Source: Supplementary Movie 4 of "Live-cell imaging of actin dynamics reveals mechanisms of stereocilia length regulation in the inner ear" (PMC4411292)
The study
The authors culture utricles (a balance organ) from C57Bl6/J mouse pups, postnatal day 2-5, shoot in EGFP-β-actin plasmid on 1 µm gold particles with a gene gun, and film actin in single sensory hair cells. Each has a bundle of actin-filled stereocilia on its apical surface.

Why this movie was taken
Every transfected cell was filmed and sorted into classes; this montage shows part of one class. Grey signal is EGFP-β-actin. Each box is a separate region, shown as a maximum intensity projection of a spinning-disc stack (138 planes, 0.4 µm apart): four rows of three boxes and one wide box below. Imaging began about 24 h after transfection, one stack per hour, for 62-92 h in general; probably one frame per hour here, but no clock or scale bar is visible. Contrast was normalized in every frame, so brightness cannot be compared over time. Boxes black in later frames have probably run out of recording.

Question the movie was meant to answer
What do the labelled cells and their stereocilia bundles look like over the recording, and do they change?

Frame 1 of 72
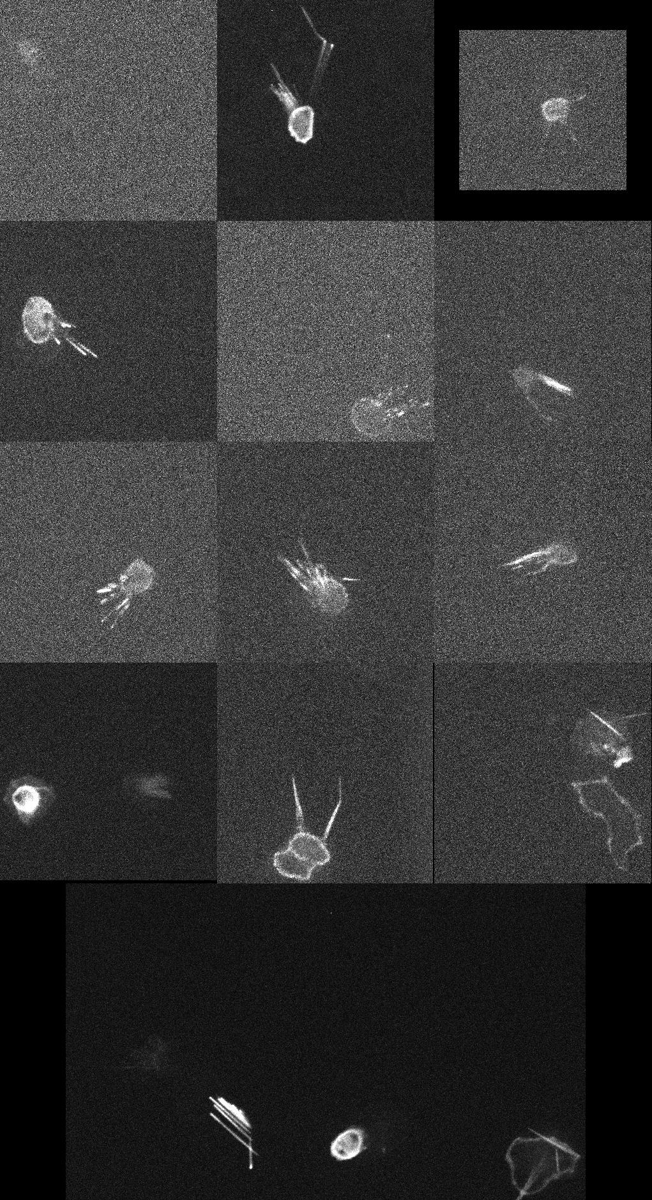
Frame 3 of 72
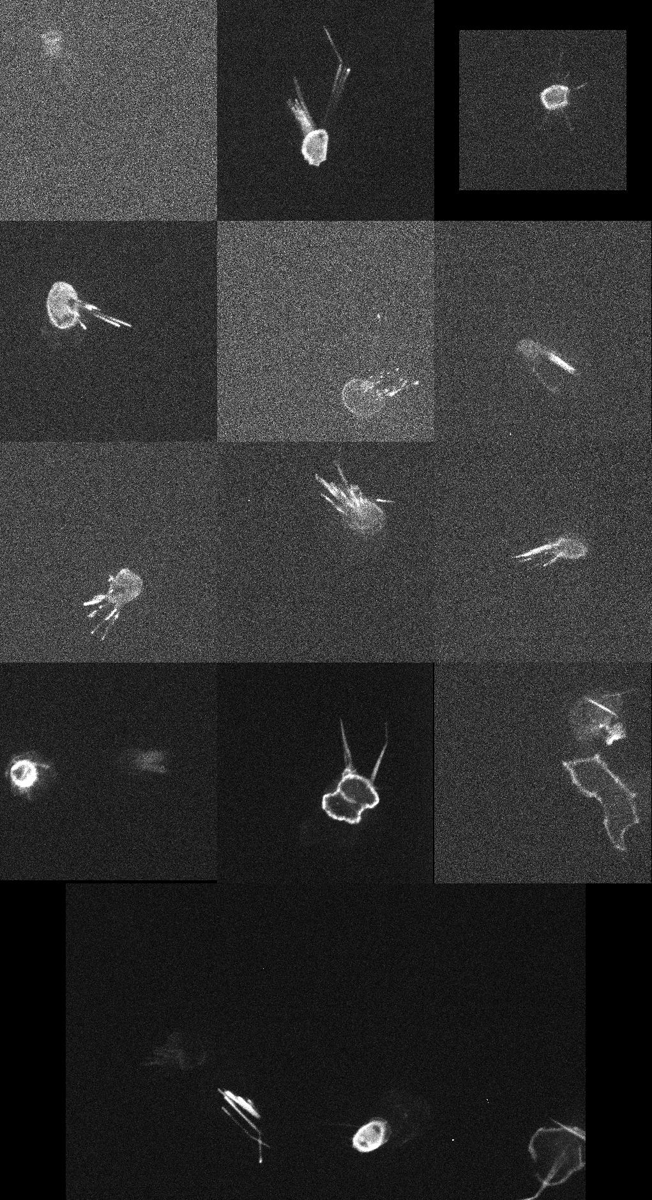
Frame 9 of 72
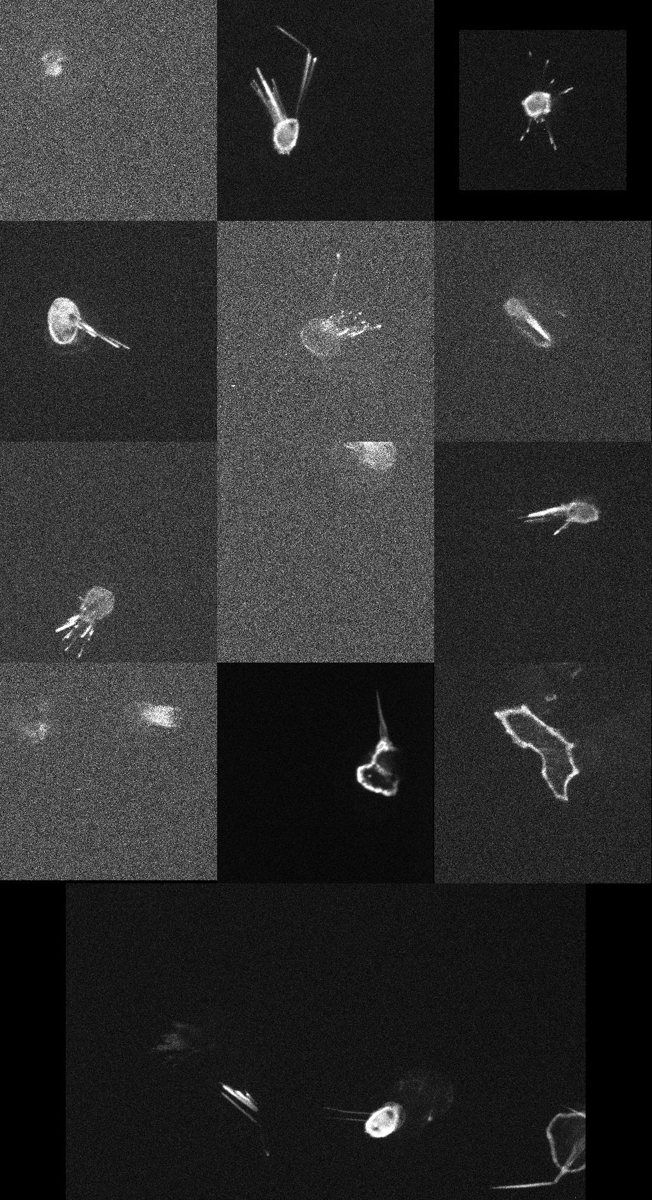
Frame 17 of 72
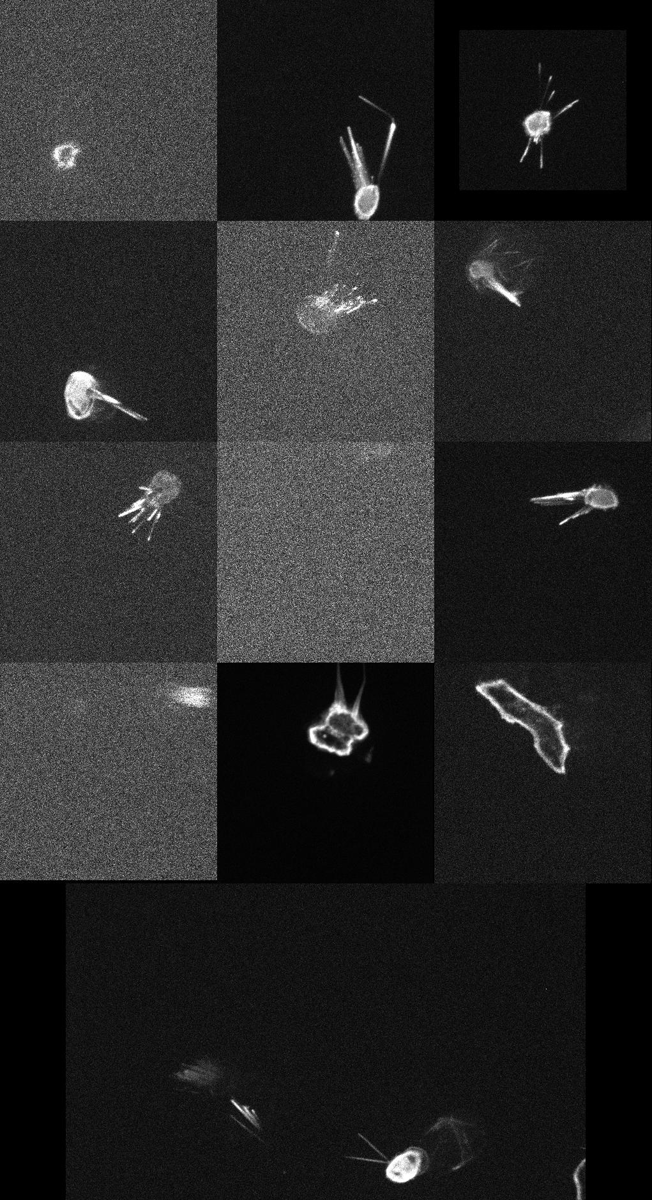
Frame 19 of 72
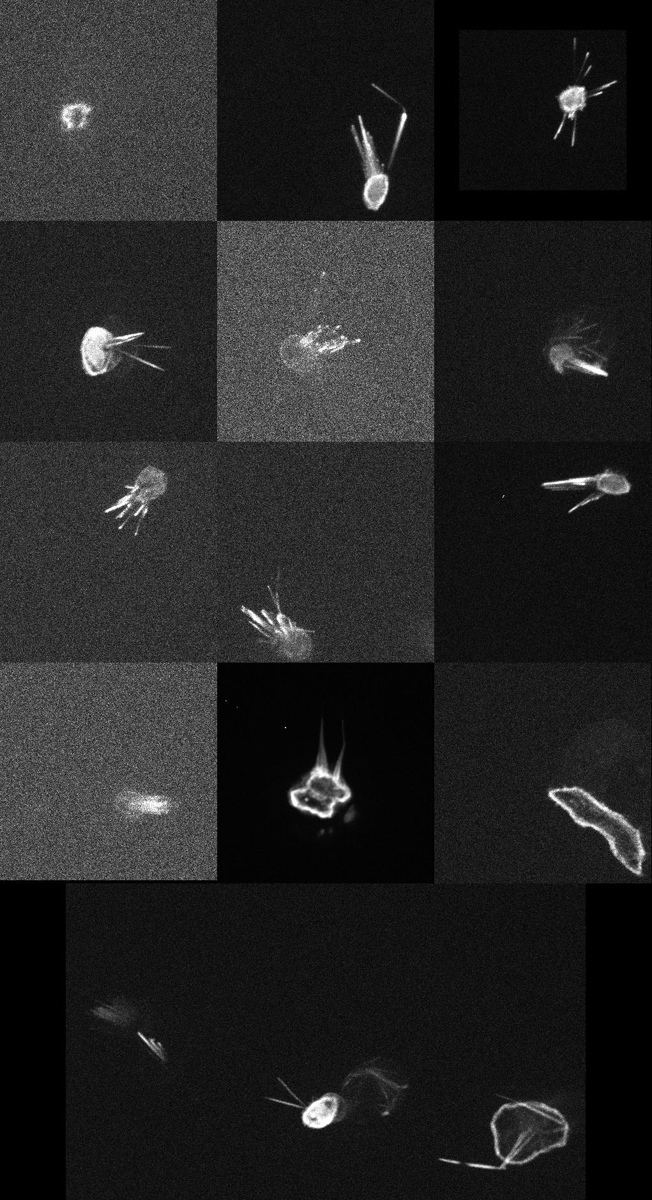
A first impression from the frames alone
A set of rods travels independently of neighbouring cells and persists for about 60 h without a visible labelled cell. Frames: judged by eye, the distance from the rods to the bright cell more than doubles, while the distances from the bright cell to the hazy hair cell and (until it collapses) to the large outline change much less. The rods first approach the hazy cell, overlie it, then separate. They become fewer or shorter in projection but remain straight. Inference: these may be shed stereocilia or a bundle fragment carried by overlying matrix, with cores surviving without a cell supplying actin. That would be a natural test of core stability. Parallax is a serious alternative: rods high above the apices would shift in projection if the explant tilted slowly.

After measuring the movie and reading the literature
Loose stereocilia-like rods stay put and fade
In one recording, a clump of actin-filled rods with no visible cell, probably sensory hairs torn off and stuck to the chamber, stays in one place while the tissue drifts past, and its rods fade away at different speeds over about 60 frames.

In one region of this montage a cluster of near-parallel, actin-labelled rods lies between two hair cells, with no labelled cell apex attached in the frames viewed. Three needed tests cannot be run from these files: depth of the rods, an independent image of any unlabelled cell, and a bleaching control. It is one cluster, with no second example found in five other movies.

The reported distance change is real: rods to bright cell grows from 119 to 299 px, while the two cells separate only from 213 to about 255 px. But the rods are not the travellers. In frames 26-63 they hold position with SD 0.9 and 1.4 px while the bright cell moves about 137 px. They are a real object in the sample, since they take the same large step as both cells between frames 18 and 19. Against perfect fixity, they wander 14 by 18 px in frames 1-18, largely together with the cells. Their angle stays nearly fixed later while the bright cell's own stereocilia swing. Tissue does tilt or shear, so parallax is a fair rival, but it would have to cancel the drift for 38 frames.

Explants were held under a harp with stereocilia facing the coverglass, and pressing utricles on coated glass is an established way to isolate stereocilia. The best reading is a bundle torn off before filming and stuck to the glass or another fixed surface. Detachment and the support are inferred, not seen.

The rods do not simply persist. Background-scaled signal falls about 20-fold, and individual rods vanish at different times. In the same unsaturated window, frames 11-18, the lower rod halves in 7.4 frames and the upper cluster in 19.8. One uniform bleaching rate does not explain this. Width stays constant or narrows, which weakens simple defocus. Rods at different depths leaving the stack could still mimic it, and the quick final fade fits that. Some end recession was seen in the lower rod, and the last rod shortened from about 40 to 36 px. So survival of some labelled actin without a visible cell to frame 63 is shown; core stability and actin disassembly are not.

Figures 1-3 show bundles on cells only, and the text read does not discuss detached rods. Detached utricle stereocilia are known preparations. What remains new is a single, uncontrolled, long record of labelled rods without a visible cell, so interest is modest.

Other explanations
1. Rods carried by moving overlying matrix: about 7% as stated, since the rods are the fixed object. Matrix pinned to the chamber is not excluded.
2. Tilt parallax of rods high above the epithelium: about 8%. FOR: the bright cell's base swings right, so tissue tilts or shears, and rods above it would shift left relative to it. AGAINST: must cancel tissue drift to 1-2 px SD for 38 frames without changing rod angle.
3. A living bundle on an unlabelled apex: about 7%. Labelled bundles in the movies generally show a labelled apex, and an apex in the tissue should move with it.
4. Other fibres or actin debris: about 3%; parallel unequal rods argue against.
For fading: (a) bleaching alone predicts one rate for rods in the same exposures; half-lives 19.8 versus 7.4 frames argue against it, but different depth or illumination could contribute. (b) Rods leaving the stack in z: constant or narrowing width and no obvious step at re-centring weaken it; unequal heights could mimic unequal loss, and the quick final loss in frames 59-63 fits it too. (c) Actin loss: compatible, not shown.

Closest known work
Nearest, opened: PMC8668996. Utricles gently pressed against polylysine coverslips leave isolated stereocilia. Same: mouse utricle stereocilia on glass without cells. Different: deliberate, permeabilized with phalloidin, imaged up to about 1 h after washing. What is left as new: one accidental, EGFP-actin-labelled cluster followed for 63 frames in culture.
Opened: PMC4570149. Twist-off bundles held in agarose, then frozen or fixed; no time course.
Opened: PMC4411292, source: stable F-actin cores in stereocilia attached to living cells.
Search result only, not opened: PMC10259482, repair of F-actin core gaps in attached stereocilia.
Searches for severed or cell-free bundles followed over time returned none.

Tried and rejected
Rods as the travelling object: rejected. Single rigid tilt: disfavoured, not excluded. Fixed-pattern camera artefact: rejected by the shared stage step. Hazy-cell template track after about frame 28 locked onto the rods; component centroids used instead, so later correlations with the hazy track are ignored. First segmentation's noise estimate failed from frame 35 and was replaced. Comparing rods in different time windows was replaced by a same-window unsaturated test. Integrated signal in frames about 20-31 not used for decay. Three candidate loose rods in other movies rejected.

